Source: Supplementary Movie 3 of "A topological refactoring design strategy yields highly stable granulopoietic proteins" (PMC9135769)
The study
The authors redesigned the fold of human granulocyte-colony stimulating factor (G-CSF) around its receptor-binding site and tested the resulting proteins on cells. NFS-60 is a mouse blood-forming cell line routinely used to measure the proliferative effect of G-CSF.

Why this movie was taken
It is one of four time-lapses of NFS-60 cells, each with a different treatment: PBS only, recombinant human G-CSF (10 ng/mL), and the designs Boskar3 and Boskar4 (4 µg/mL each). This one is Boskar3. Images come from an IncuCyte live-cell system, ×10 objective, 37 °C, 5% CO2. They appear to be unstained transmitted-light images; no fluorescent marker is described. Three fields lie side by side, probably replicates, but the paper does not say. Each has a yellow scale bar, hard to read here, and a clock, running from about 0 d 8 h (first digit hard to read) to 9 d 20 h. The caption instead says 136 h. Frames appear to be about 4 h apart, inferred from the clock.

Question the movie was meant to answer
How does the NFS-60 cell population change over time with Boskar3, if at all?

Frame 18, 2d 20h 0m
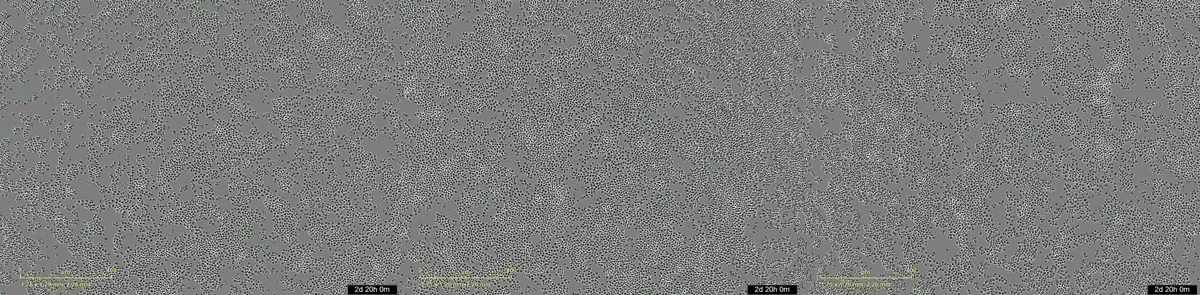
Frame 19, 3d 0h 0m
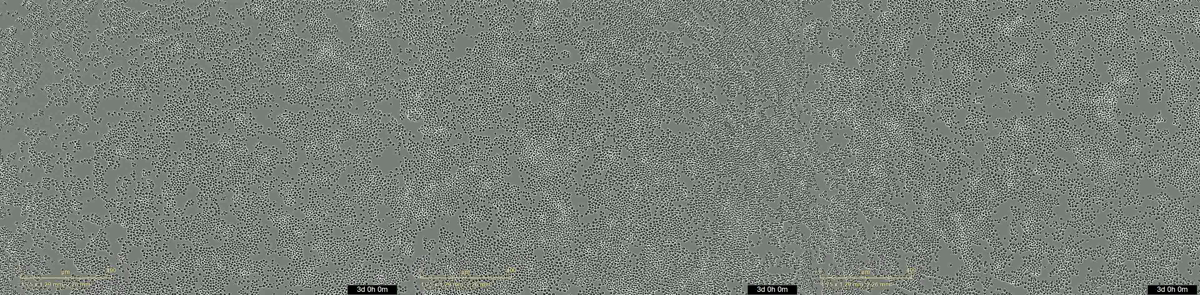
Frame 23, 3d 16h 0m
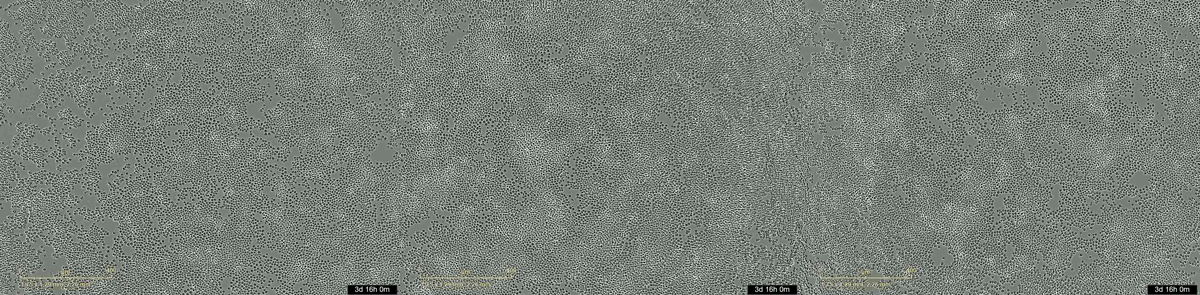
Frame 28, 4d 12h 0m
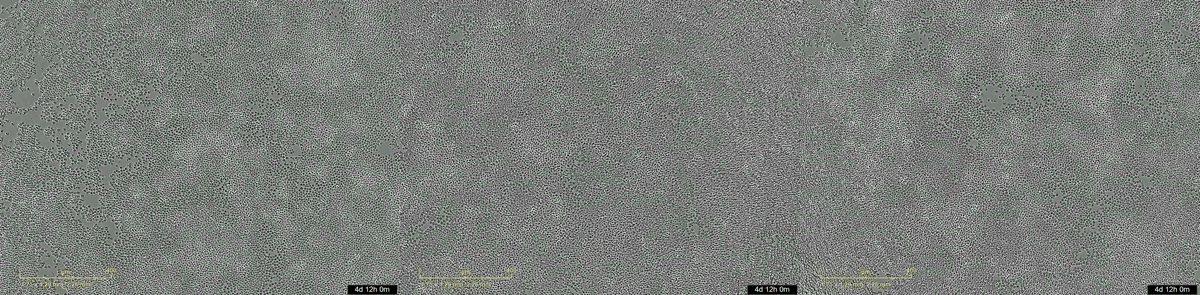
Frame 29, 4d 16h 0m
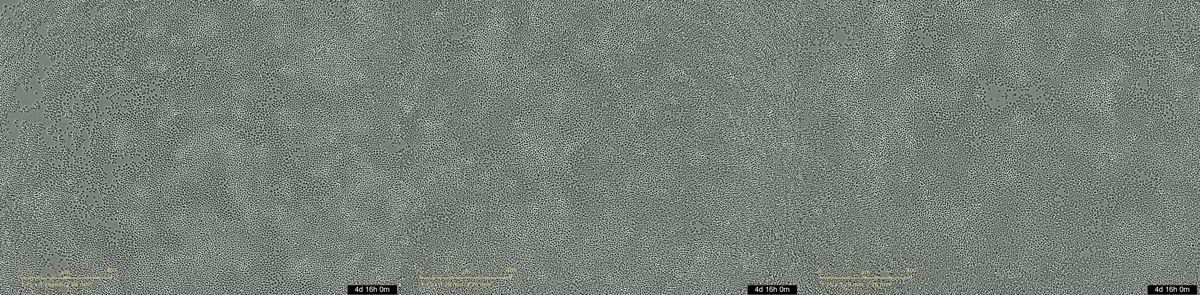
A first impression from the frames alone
Isolated cells inside the main gap persist for about two days with little apparent multiplication while islands around them grow. Seen: the gap holds a small scatter of single or loosely paired cells at 2d 12h. A similarly small scatter in much the same arrangement is still there at 4d 12h, while neighbouring islands thicken and press in from the edges. In the close-ups before this, several cells at this site look smaller than cells in the islands. At the roughly 38 h doubling time in my notes, descendants forming small clusters would be expected. Inference: these may be cells that do not respond to Boskar3, such as quiescent, dying or low-receptor cells. Alternatively, growth under Boskar3 may depend on neighbours through secreted or contact signals. Daughters could also leave to join islands, so a steady count is not proof of arrest. My notes mention these cells but never ask why they do not fill the gap themselves.

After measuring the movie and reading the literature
Stalled cells left behind in a gap
Five single objects and one small clump in one slow-closing gap stay fixed and do not multiply for about three days while the culture fills in around them; they may be dead or dying cells stuck to the coated plastic, which was not tested, and isolated normal-looking cells elsewhere in the film do multiply.

What is untested comes first: the movie has no viability, receptor or division marker, so why these cells stall is inference. The contrast test that supports my reading also failed once in four comparisons.

NFS-60 cells depend on a cytokine. Here they were washed out of IL-3, placed on poly-L-lysine plates and given the weak G-CSF mimic Boskar3. The first reader noticed isolated cells in the last gap of field 3 that did not seem to multiply.

That is seen, in one gap. The view jumps between frames, so frames were aligned. Five of five single objects can be followed from 1d 12h to 4d 16h, in 16-20 of 20 frames each, wandering less than one pixel; none left a lasting daughter. A neighbouring clump gained a few members early and then stopped. The gap as a whole did fill, from about 9 to 32 objects, apparently by large dark cells arriving from its margins. The claim therefore covers only the western part.

At 2d 12h three of four measured singles were pale (about 30, against 58 for nearby reference cells), like starved PBS cells (35-39). Across all fields, pale isolated objects gained nothing on average over 24 h relative to empty spots of equal local density. Dark isolated cells gained 0.78 cells with Boskar3 (from f10) and 0.55-0.77 with Boskar4. Dark exceeded pale clearly in three of four comparisons; Boskar3 from f6 was not clear (0.34, interval -0.16 to 0.84). Most of the pale gap objects are therefore probably dead or terminally stalled cells stuck to the coating (65%).

A need for neighbours is not supported. Dark isolated cells in sparser surroundings gained no less than those in denser ones in Boskar3 (0.97 versus 0.57 from f10), and sparse tiles expanded like dense ones. Migration and overlap blunt these tests, and truly clonal density was never imaged.

Evidence against my reading: one of five singles keeps live-like contrast for 76 h and twice looks like a doublet. Three pale gap objects darken with time. After removing crowded objects, only three in Boskar3 and none in Boskar4 can test this darkening, so recovery of living cells stays open at 12%.

The paper does not report this: Fig. 2 and Supplementary Fig. 1 plot population confluence. Cooperative sparse growth is published for BT-474 cells but is not seen here. This is a real, mostly ordinary finding.

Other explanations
1) Boskar3 growth needs neighbours: about 7%. Against: in Boskar3 at f10, dark isolated cells in the sparser half gain 0.97 [0.42,1.58] (n=42), no less than in the denser half, 0.57 [-0.12,1.26] (n=36); at f6, 0.34 [-0.02,0.72] versus -0.04 [-0.47,0.37], neither clearly above zero. Boskar4: f6 0.47 versus 0.65, f10 0.96 versus 0.59. Sparsest tiles expand as much as densest (Boskar3 x1.65, 1.71, 1.57, 1.52) and 3 of 3 fields double alike. Limits: migration, overlap, no truly clonal density; the single-cell conditioned-medium test cannot be run here. 2) Living quiescent or low-receptor cells: about 20%. For: object a and the darkening. Against: most are pale; no receptor or viability readout. 3) Division balanced by loss of daughters: about 5%. Against: fixed arrangement for 76 h at 4 h sampling; for: the doublet episodes of a. 4) Artefact or non-cellular debris: about 3% for the group. The objects register over 16-20 frames, so they are physically there; the faintest could be debris.

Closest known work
Nearest opened: PMC6695196 (passages): 1-20 BT-474 cells imaged every 4 h in an IncuCyte; net growth rate rises with starting number. Same: sparse-cell growth by time-lapse. Differs: isolated wells, another cell type, and cooperative growth, which is not seen here. PMC2561048 (opened, passages): BaF3 cells with G-CSFR, survival after cytokine depletion; no imaging of leftover cells. PMC12628175 (opened, passages): follow-up Boskar4-derived agonists with NFS-60 assays; passages returned mention no non-responding cells. PMC8923455 (opened by keyword, only references returned; abstract): autocrine model of Allee effects. Left as new: only the description of these leftover objects in one gap.

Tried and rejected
Unregistered comparison (correlation about 0), replaced by registration. Immobility as sign of death: rejected. Spot area as classifier: barely separates PBS from live cells (1.7 vs 2.1 px2). Unmatched clone ratios replaced by density-matched gains, which removed the Boskar3 f6 result. Pale ratios in a check had wide intervals, so 'no clone growth' is an average, not per cell. The G-CSF isolated-cell test (dark ratio 0.78 [0.54,1.03]) is uninformative: empty spots refill within 24 h. The broader darkening result (n=15 and 13) mostly comes from objects that became crowded; only 3 survive an isolation filter. PBS serves as detection check: dark -0.14 [-0.50,0.22], pale -0.01 [-0.17,0.17], no growth, as expected. A check gave no output and was rerun. Searches 20, 26, 27 and 30 found no direct match.

